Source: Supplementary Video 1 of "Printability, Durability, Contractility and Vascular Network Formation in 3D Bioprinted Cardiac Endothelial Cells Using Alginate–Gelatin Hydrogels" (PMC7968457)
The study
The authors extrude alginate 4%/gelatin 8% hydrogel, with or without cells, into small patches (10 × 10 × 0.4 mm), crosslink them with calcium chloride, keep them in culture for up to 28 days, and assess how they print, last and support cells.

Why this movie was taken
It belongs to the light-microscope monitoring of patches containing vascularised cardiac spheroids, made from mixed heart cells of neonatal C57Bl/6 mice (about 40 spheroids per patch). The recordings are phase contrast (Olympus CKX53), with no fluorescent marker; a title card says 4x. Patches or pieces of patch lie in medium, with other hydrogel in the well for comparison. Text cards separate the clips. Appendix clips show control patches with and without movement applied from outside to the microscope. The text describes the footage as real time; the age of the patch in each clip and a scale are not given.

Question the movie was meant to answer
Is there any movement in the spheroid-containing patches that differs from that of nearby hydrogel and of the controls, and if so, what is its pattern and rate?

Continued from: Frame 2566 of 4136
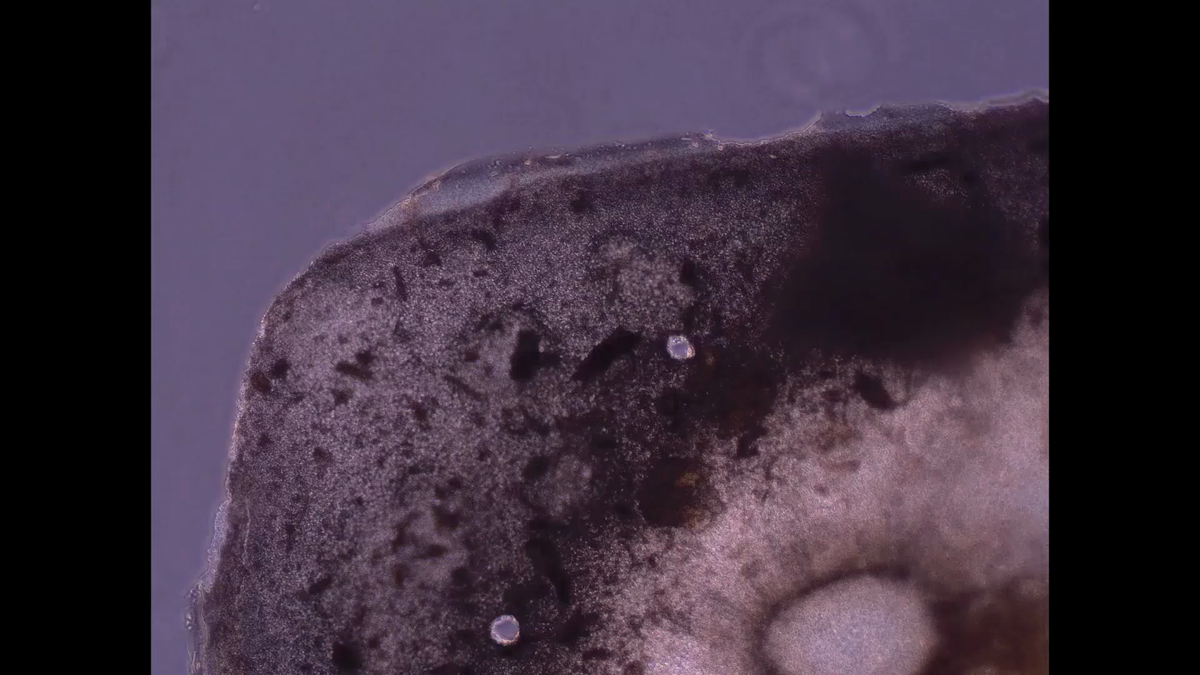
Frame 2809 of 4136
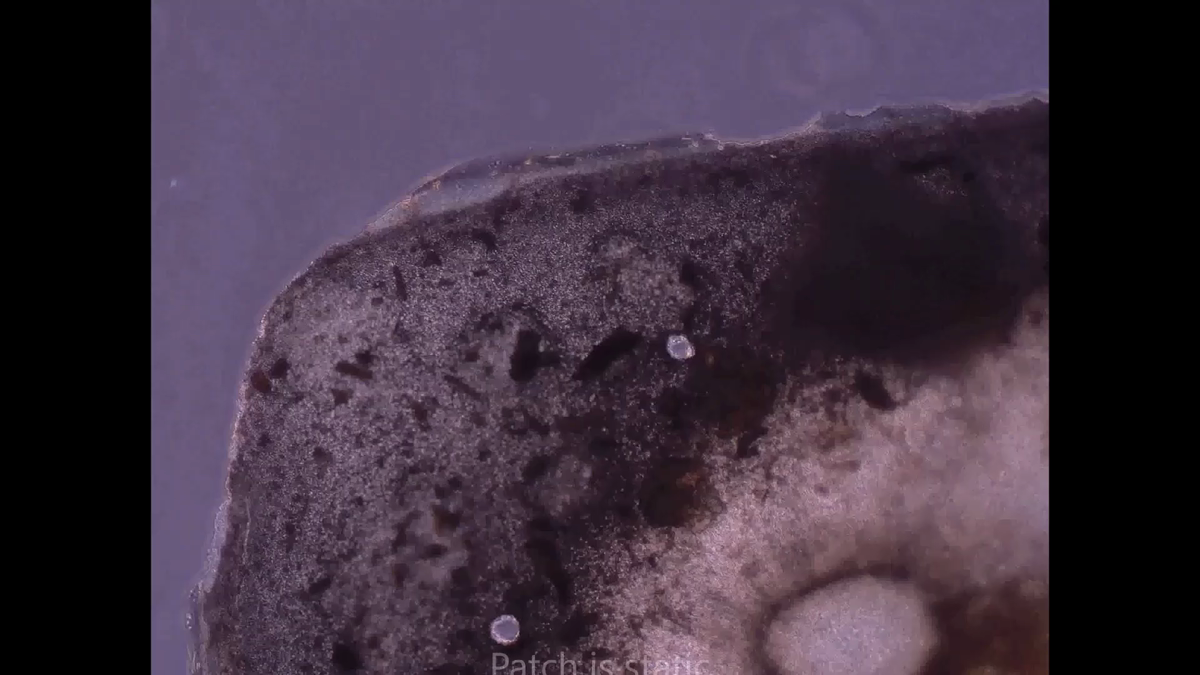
The control patch is truly at rest. Its smooth margin, dark clumps, two bright-rimmed bodies and pale oval all keep their places to within a few hundredths of a per cent of the field width. Its cells thus produce no twitch or compaction that these views can detect. That fits cells without rhythmic calcium cycling, although slow stress-fibre traction would be too gradual to show in so short a clip. The authors' new caption calls the patch static.

This stillness separates the control from the spheroid patches, because A and B shifted several to many times more against still surroundings. The fine grain softens slightly here but not along one direction, unlike the sideways smear in A, so compression alone does not reproduce that smear. The difference supports movement particular to A and B. It does not make that movement cellular, since the control's gel may simply be stiffer, thicker or better anchored.

A tiny speck now lies in the medium where none was visible before. If it drifted in, gentle flow is not displacing this patch, but a looser one could respond differently.

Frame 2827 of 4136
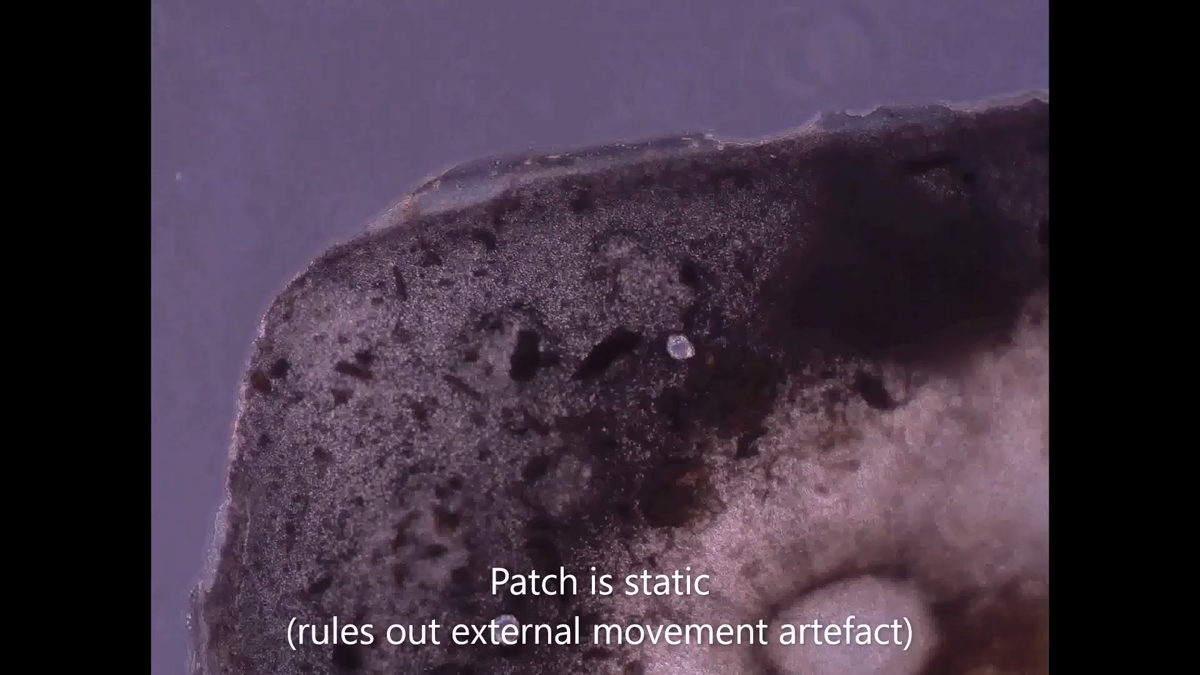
The control patch remains still on a timescale that now matters. At ordinary video rates (about 30 frames per second, my assumption), these closely spaced views span roughly 0.6 s, or two to three cycles at 258 per minute. Its margin, dark clumps and the clear bright-rimmed body keep their places, and its grain stays free of directional smear. No visible twitch therefore occurs, which fits cells that lack rhythmic calcium-driven shortening. Patches A and B shifted detectably between views about this far apart.

The speck in the medium creeps steadily in one direction, supporting my guess that it is drifting. It is probably debris carried by weak flow, and that flow does not rock the patch.

The authors' caption says this stillness "rules out external movement artefact", which is too strong. It argues against vibration during this clip, but not during the earlier ones, and a thinner, softer or looser spheroid patch could respond where this one does not.

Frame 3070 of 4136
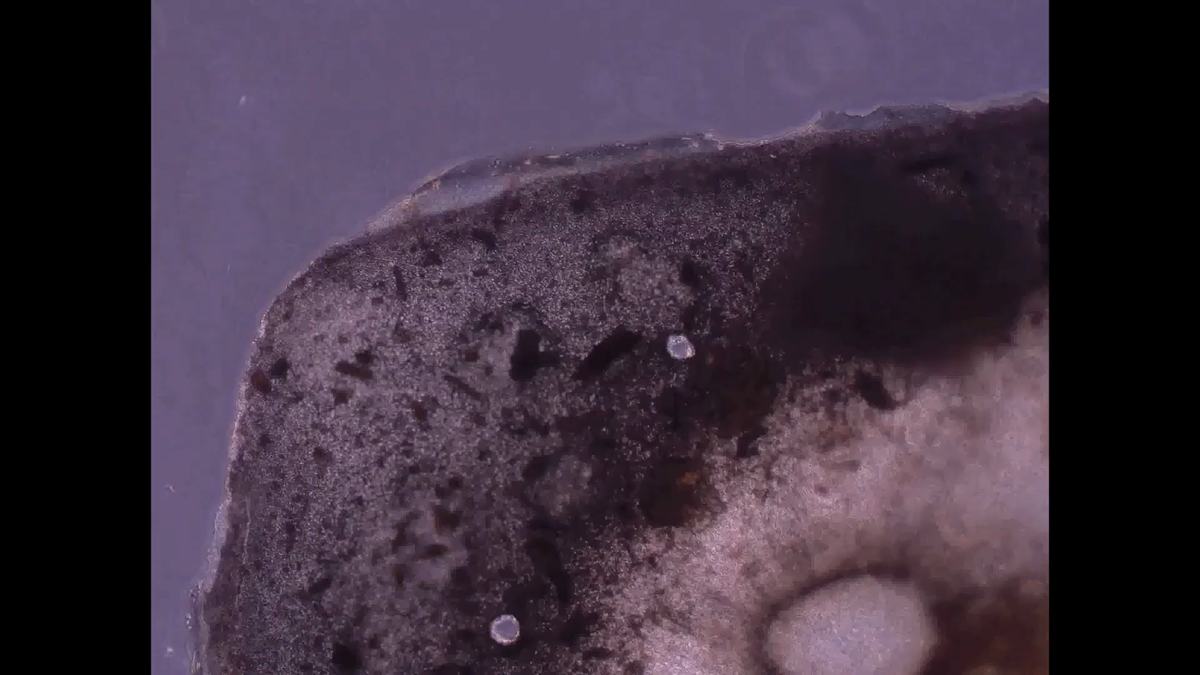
The control patch remains still for roughly 8 s if the video runs at about 30 frames per second, long enough for some 35 beats at 258 per minute. Its margin, dark clumps, pale oval and both bright-rimmed bodies hold their places, with no local pull around any of them. This fits cells without calcium-driven beating, though it says nothing about slower stress-fibre traction.

The medium is moving, however. The speck drifts steadily past the patch's rounded corner, and a few others appear beside the nearby flank. These are probably debris or shed cells carried by weak convection. The speck shows no clear back-and-forth motion, so sloshing is not evident here.

The contrast with A and B therefore holds over a longer stretch: they shifted to and fro within seconds, and this patch does not. Steady flow of this kind would not explain a to-and-fro motion anyway. Agitation that differed between clips, or looser anchorage of A and B, could, so this control does not reveal the source of their movement.

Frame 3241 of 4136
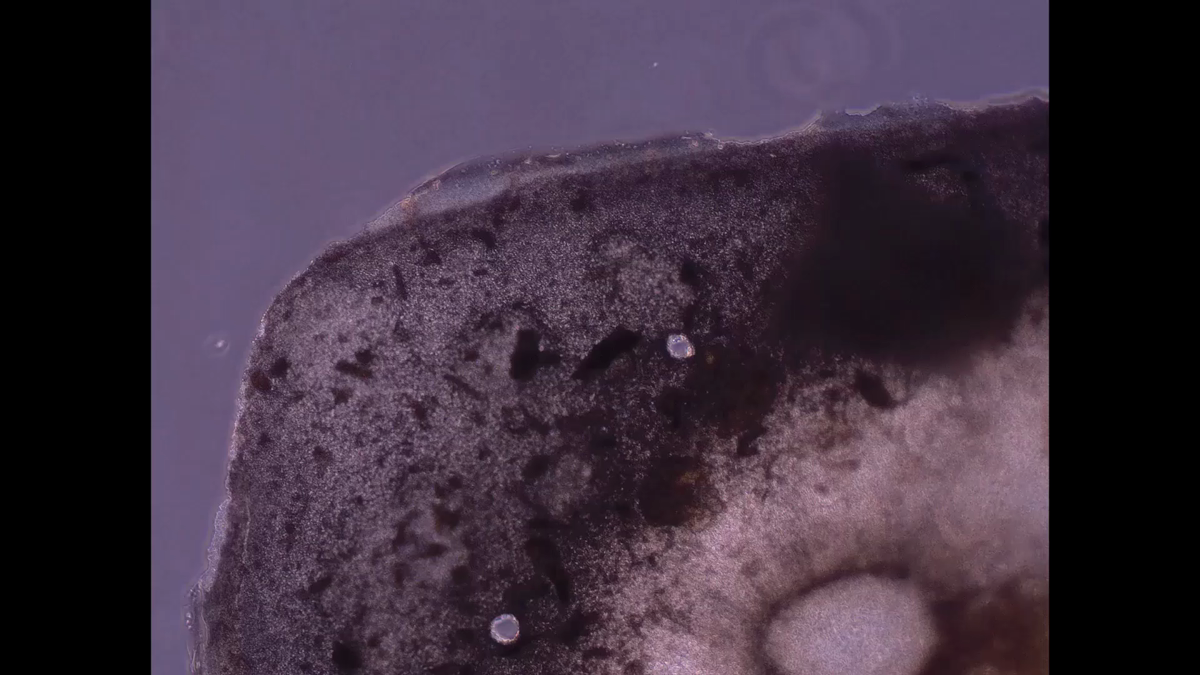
The same control patch is about to be moved from outside: the authors' new card says the operator will apply movement to the apparatus. So far the gel is at rest, with its corner, dark clumps, pale oval and both bright-rimmed bodies in the same places as before the card. It has therefore neither compacted nor drifted, although the unknown gap between clips leaves slow cell traction untested. Different specks lie in the medium, fitting loose debris moving around a settled patch.

This is a useful positive control for passive motion. A push should carry clumps, pore and margin together, perhaps with wobble where the gel is soft or poorly anchored, then fade as gel and medium damp it. Cardiomyocyte twitches should instead strain gel around a spheroid and repeat without a push. Even so, one operator's shove cannot represent every outside source, such as steady low-level vibration.

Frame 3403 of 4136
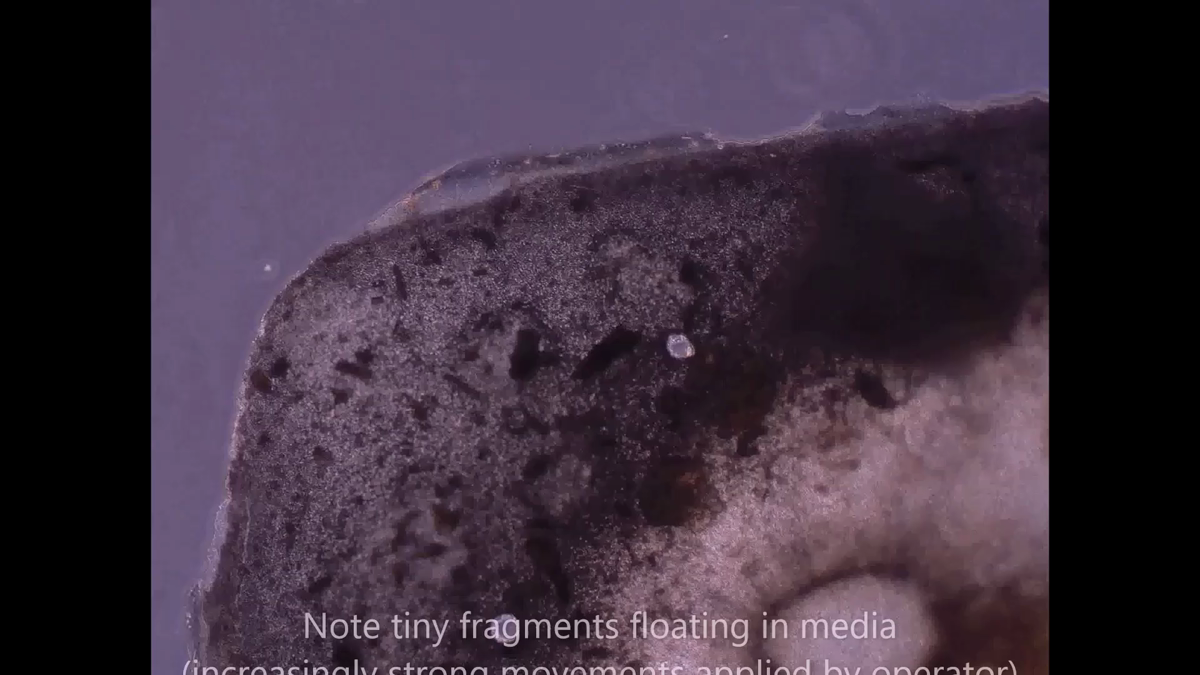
The control patch is still at rest while medium flows past it, so this gel resists the weak drag of that flow. Two specks travel steadily, without reversing: one along the flank towards the corner, the other past it, away from the patch's upper margin. Their paths differ in direction, as if the fluid curves around the corner. Meanwhile the margin, dark clumps, pale oval and bright-rimmed bodies stay fixed. Tiny particles follow the fluid, whereas a large patch is probably held by its weight and friction or adhesion to the dish.

The authors' new caption says increasingly strong movements are being applied, but neither the gel nor the specks show a jolt yet. The pushes may have been too weak, too brief to be caught, or still to come. The steady drift could also be convection, as in the undisturbed clip. So the specks are sensitive flow tracers, but this slow flow does not test whether a few-hertz vibration could rock a looser patch.

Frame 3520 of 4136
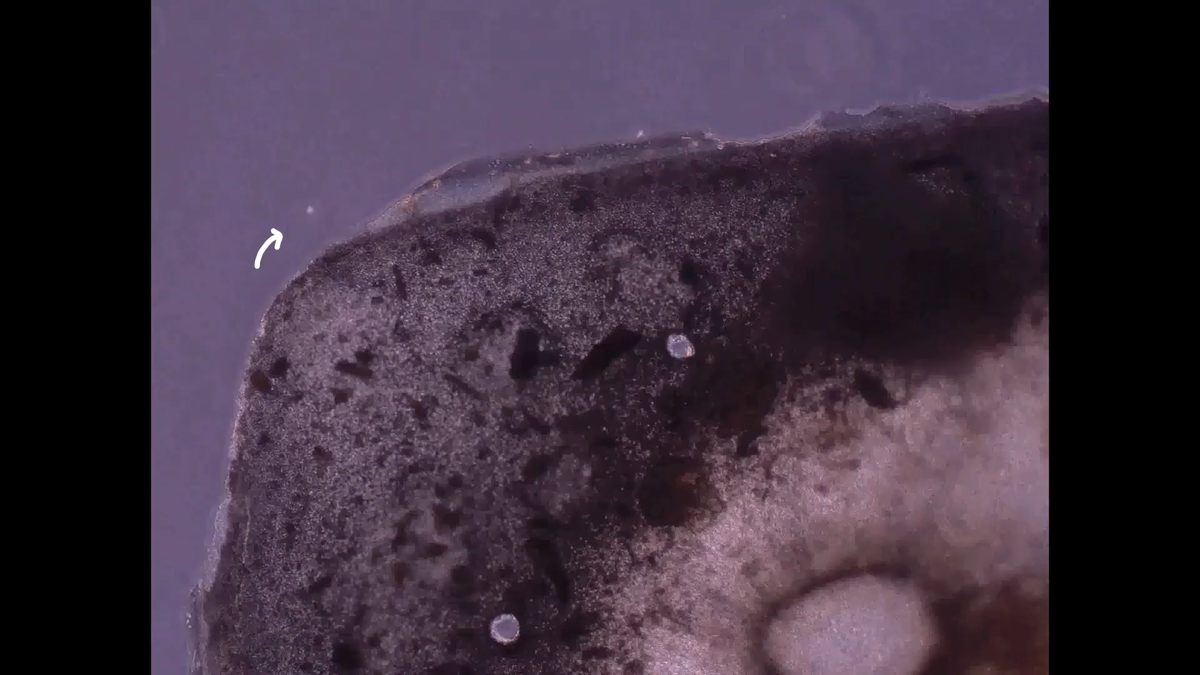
The first outside movement now reaches the medium, while the control patch stays undeformed. At first the specks glide past the rounded corner and along the upper margin. Then they lurch together, by about 1% of the field width, slip back, and repeat smaller shared jumps before drifting on. A common lurch of separate particles means that the fluid itself is jolted, which fits the authors' "increasingly strong" pushes.

The gel's margin, dark clumps, pale oval and both bright-rimmed bodies meanwhile hold to about a hundredth of a per cent of the field, roughly a hundredfold less than the specks at the largest jolt. No point pulls in surrounding gel, again fitting cells without rhythmic shortening. Embedded cells are probably shielded from the flow, because alginate's nanometre-scale mesh largely blocks bulk flow and supplies them mainly by diffusion.

The marked speck, probably debris or a shed cell, still advances overall past the corner. Two others run more nearly parallel to the upper margin, one apparently emerging from over the gel's edge, which supports my idea that the flow curves round the patch. So gentle jolts move fluid past this gel without visibly rocking it.

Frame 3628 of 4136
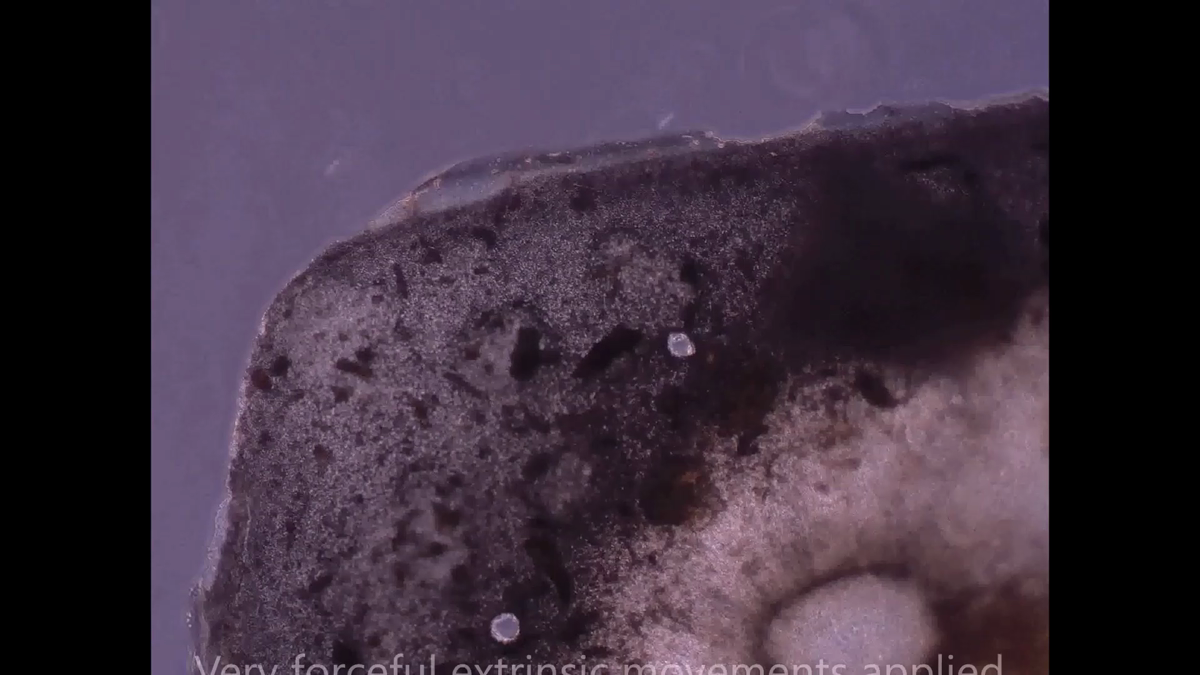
The shaking strengthens until the control patch itself begins to move. Early on, only the medium sways: the speck near the rounded corner slips back and advances in uneven steps, while the gel shifts by no more than about 0.03% of the field width. Near the end, the gel starts to jitter, reaching about 0.15%, and by then that speck and the one above the upper margin are smeared along the same slant, as if fluid carries both quickly. The authors' rising caption, "very forceful extrinsic movements applied", fits this.

Margin, dark clumps and bright-rimmed bodies shift nearly together, with no point drawing in its surroundings. The cause is therefore movement of the patch as a piece, or of the dish beneath the lens, rather than traction by its cells. The loose specks travel many times farther than the gel, because tiny particles follow the fluid whereas the gel is held by its weight, elasticity and grip on the dish.

Sloshing alone moved this patch little, but strong shaking produces a whole-patch jitter close in size to patch B's. An outside origin for B's motion is thus mechanically possible.

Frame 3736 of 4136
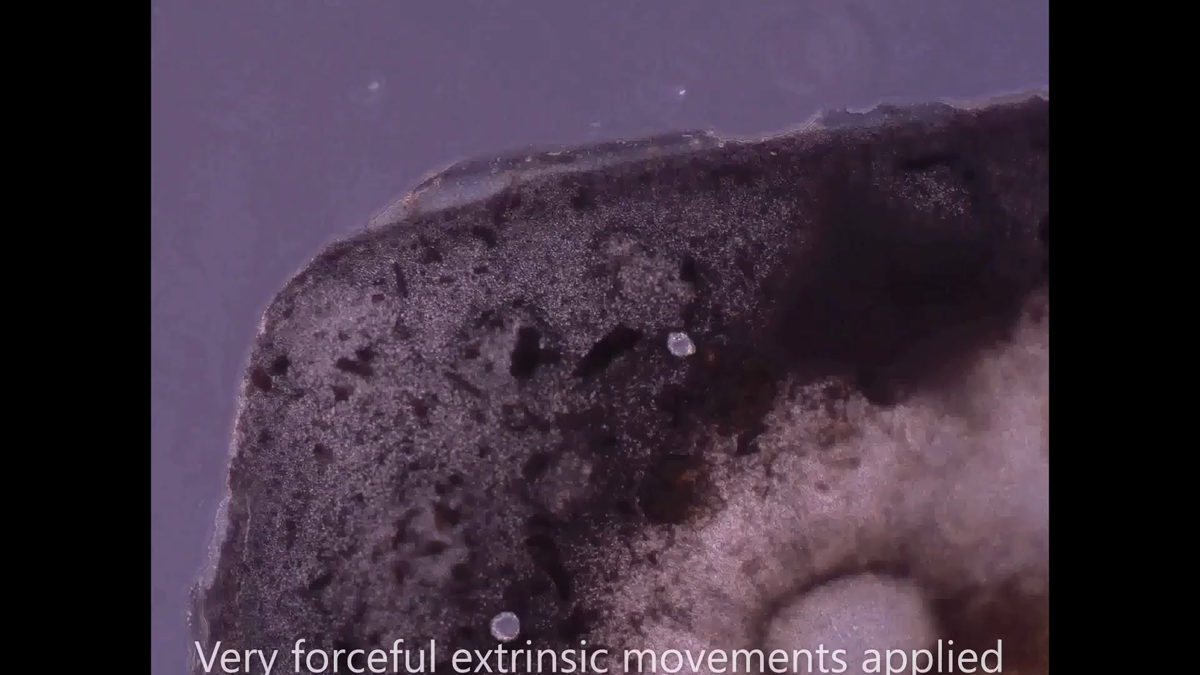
The shaken medium carries loose particles back and forth repeatedly, and the control patch jitters with it on a far smaller scale. The two specks above the gel reverse mostly in step, by up to about 2–3% of the field width between views, which confirms that their earlier smear was fluid motion. The speck near the corner makes the larger net advance, probably because flow is slower close to the gel, or because the specks lie at different depths. Both end farther from the upper margin, so weak flow persists beneath the shaking.

Margin, dark clumps and bright-rimmed bodies swing together by about 0.2% of the field. They settle roughly 0.1% from where they began this interval, towards the patch's upper margin, and are still again before it ends. The nearly shared displacement means a slight slip of the patch or dish, not contraction, and no local strain suggests that the reportedly non-contractile cells respond.

Outside movement thus has a signature here: small irregular whole-patch jitter, with free particles swinging many times farther and the gel left slightly displaced. Patch motion beside still, truly loose debris would be harder to blame on sloshing.

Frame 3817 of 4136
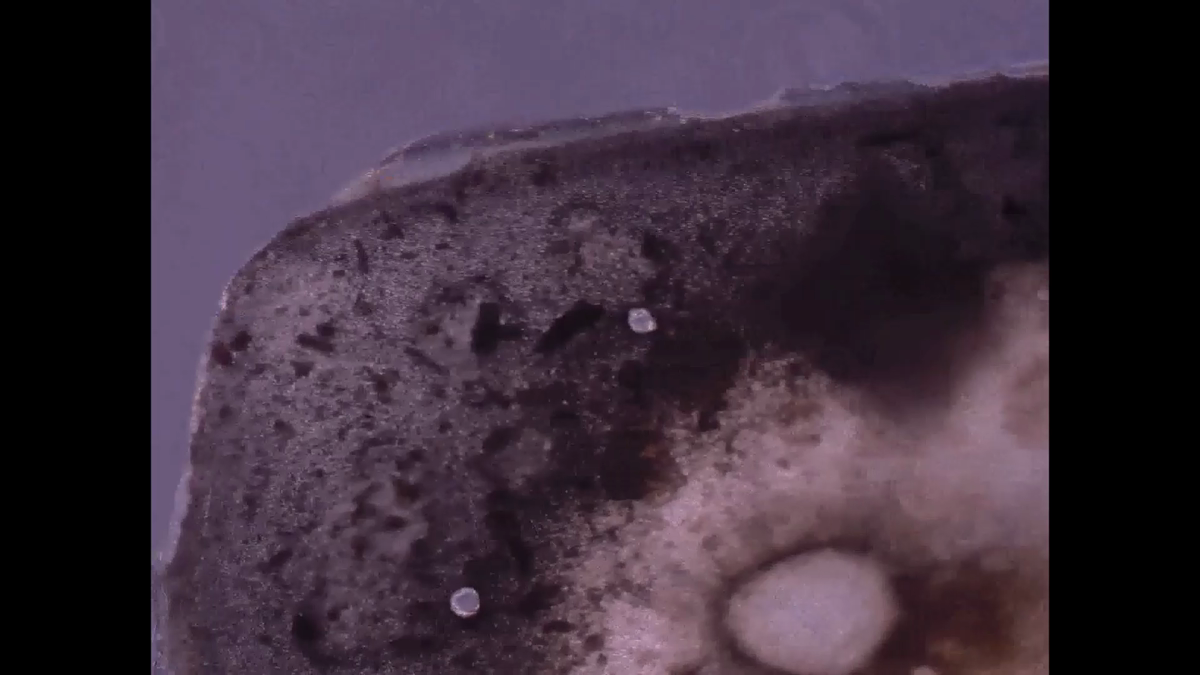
The control patch is now carried bodily by outside movement. At first the gel moves by less than 0.1% of the field width while the free specks drift on away from its upper margin. Then margin, clumps, bright-rimmed bodies and pale oval shift together towards the side of the upper margin, by nearly 5% of the field, swing sideways and fall part of the way back, all within about 1.2 s at the assumed 30 frames per second. They end displaced by nearly the same amount in the same direction, so the patch has neither shortened nor drawn in around any point. Shared displacement fits a shifted dish or stage better than cell traction, although sliding on the dish is possible. A slight slant during fast motion disappears afterwards; it could be brief gel shear, but line-by-line camera readout would look the same.

This push moves the patch more than twenty times farther than the preceding shaking did. The better contrast for contraction is therefore irregular whole-patch translation against repeated local strain from cardiomyocytes. The specks are lost from view as the patch moves, so they cannot show whether fluid and gel moved together.

